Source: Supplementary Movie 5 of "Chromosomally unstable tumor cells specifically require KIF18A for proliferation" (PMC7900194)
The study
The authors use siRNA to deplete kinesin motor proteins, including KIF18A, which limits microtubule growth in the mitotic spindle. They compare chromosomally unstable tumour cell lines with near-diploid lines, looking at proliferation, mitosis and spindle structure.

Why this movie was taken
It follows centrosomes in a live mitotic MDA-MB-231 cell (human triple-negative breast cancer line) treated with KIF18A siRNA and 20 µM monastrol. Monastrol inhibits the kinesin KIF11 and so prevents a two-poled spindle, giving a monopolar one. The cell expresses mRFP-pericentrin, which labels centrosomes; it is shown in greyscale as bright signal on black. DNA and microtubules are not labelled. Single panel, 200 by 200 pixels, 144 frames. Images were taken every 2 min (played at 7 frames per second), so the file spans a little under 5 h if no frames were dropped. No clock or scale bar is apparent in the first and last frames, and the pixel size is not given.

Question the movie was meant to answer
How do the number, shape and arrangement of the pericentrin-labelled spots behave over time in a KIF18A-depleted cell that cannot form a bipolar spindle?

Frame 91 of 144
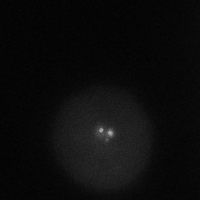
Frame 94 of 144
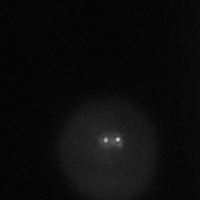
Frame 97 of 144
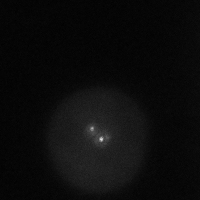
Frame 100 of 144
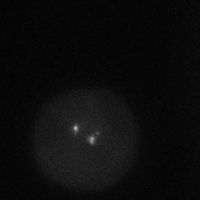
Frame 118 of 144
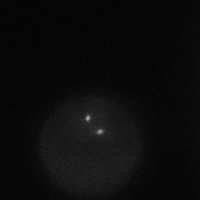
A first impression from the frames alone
A third pericentrin focus is drawn out of, or away from, one centrosome, stays apart for over 20 min, then appears to rejoin it. Seen: a dim speck is already beside the larger centrosome at frames 90-91. It stands clear across a darker gap at frames 99-111, abuts the elongated core at frame 115, and is lost in one oval core at frame 118. Known (cited in the notes): monastrol arrest alone fragments pericentrin in RPE1 cells. Inference: the pericentriolar scaffold may be stretched and recovered reversibly, or a centriole may have disengaged. A reversible outcome is less expected than progressive scattering, and it occurs without two opposed poles pulling.

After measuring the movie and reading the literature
Third centrosome speck: real, but return unproven
In one cell with a single spindle pole, a faint third centrosome speck sits beside one centrosome for about half an hour and then can no longer be separated from it, but similar faint specks had been there for over 80 minutes before and had dropped out of view and come back five times, so this single-plane movie cannot show that a piece was pulled out or that it rejoined.

Three things that would settle this cannot be tested here: depth, centriole content, and a control-siRNA monastrol movie. The evidence is one cell, one movie and one final disappearance.

What is seen. The cell holds its two centrosomes close together at a single pole. A third, fainter pericentrin focus is genuinely present: it is a separate peak in 15 of 15 frames from 97 to 111, and never less than 16 SD above cytoplasmic noise there. The dark gap beside it is intermittent, though: clear at 99-105 and 107-108, nearly shut at 106 and absent at 109.

The start does not support a piece being drawn out at frame 90. One to three dim foci are resolved in 42 of 42 frames from 44 to 85. The bright pair then overlaps for three frames, and afterwards a dim focus is on its other side. Turning of the pole in depth would do this, but that is inferred, and identity is lost across the overlap. The later focus is somewhat brighter than the one just before, which counts against simple continuity.

The end is open. Frames 115-117 run from shoulder to two lobes to one oval, as an approach would, and no separate focus is resolved in the next 8 of 8 assessable frames. That loss is longer than the five earlier ones, all of which were followed by a resolved focus within one to three frames. This favours real approach and I raised that rival accordingly. Against fusion, a sharp synthetic speck is recovered in 0 of 64 trials at 4 px or less and 62 of 64 at 8 px, while a blurred one is recovered in only 4 of 64 at 8 px. Overlap or defocus would therefore look the same. The lower centrosome does blur alone at 112. Its elongation and summed signal do not decide, since both vary as much while the focus is still separate. After 125 it is out of focus.

What is known. The source paper uses this movie for fragmentation of initially intact centrosomes, and Fig. 7 counts extra gamma-tubulin foci in fixed monopolar cells, some in controls. The nearest other paper, PMC5474744, shows fragmentation in monastrol and centrioles re-associating after washout in RPE1. Only return under continued inhibition would be new, and it is not established.

Verdict: a real focus within the fragmentation already reported. Drawing out at frame 90 is not supported and rejoining is unproven. Cause and mechanism, including dynein, HSET or scaffold elasticity, are untested, and nothing is claimed beyond this cell.

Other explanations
1. True approach and re-coalescence with L at 114-118. For: items (a) and (b); 8/8 later frames without the speck; dynein-dependent coalescence of pericentrin condensates is known (PMC8349556). Against: a blurred speck would also be missed, no demonstrated flux gain, n = 1. About 0.22.
2. New piece drawn out of L at 86-90. For: brighter after 89, nothing resolved 86-88. Against: foci in 42/42 frames just before; no bud or thread seen. About 0.10 (can coexist with 1).
3. The focus is a disengaged centriole with PCM. For: monastrol arrest causes this in RPE1 (PMC5474744). Against: up to three dim foci earlier; about 60% of multipolar KIF18A-depleted cells have PCM foci without centrioles, a figure that does not decide this cell. No centrin here. About 0.08.
4. Noise or display artefact. Against: 11-36 SD, stays with the pole. Below 0.02.

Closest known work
Nearest: PMC5474744 (opened). Same: monastrol arrest, PCM fragmentation, acentriolar PCM fragments, live re-association of separated parts. Differs: RPE1, eGFP-centrin live, after monastrol washout, HSET-dependent, no KIF18A loss. Left as new would be only return of a pericentrin focus while KIF11 stays inhibited, which is unproven here.
PMC7900194 (opened, source): this cell, fragmentation only.
PMC8349556 (opened): pericentrin granules fuse and split in seconds in late G2/early mitosis; no monopole.
PMC10824666 (opened): KIF18A loss raises pericentrin focus count; fixed.
PMC12121739 (opened): acentriolar PCM foci after Myo10 or HSET loss; passages read are fixed scoring.
PMC9307276 (abstract only): dynein-based PCM self-clustering in interphase cells lacking centrioles.

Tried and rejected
Multi-Gaussian decomposition overfits, so not used for flux. Elongation and summed flux of L: neither separates fusion from overlap, since their ranges overlap between frames with and without a resolved speck. First spike-in: its apparent recoveries at 4-6 px in 122-127 could count L's own peak; replaced by the stricter count of extra peaks. Single-ellipse fits at 116 and 125 dropped (two lobes, defocus). Signed-side values near 42-44 unreliable because the cores swap order. Movies 1 and 2: wrong label for a control. No conversion to microns, as no pixel size is given.

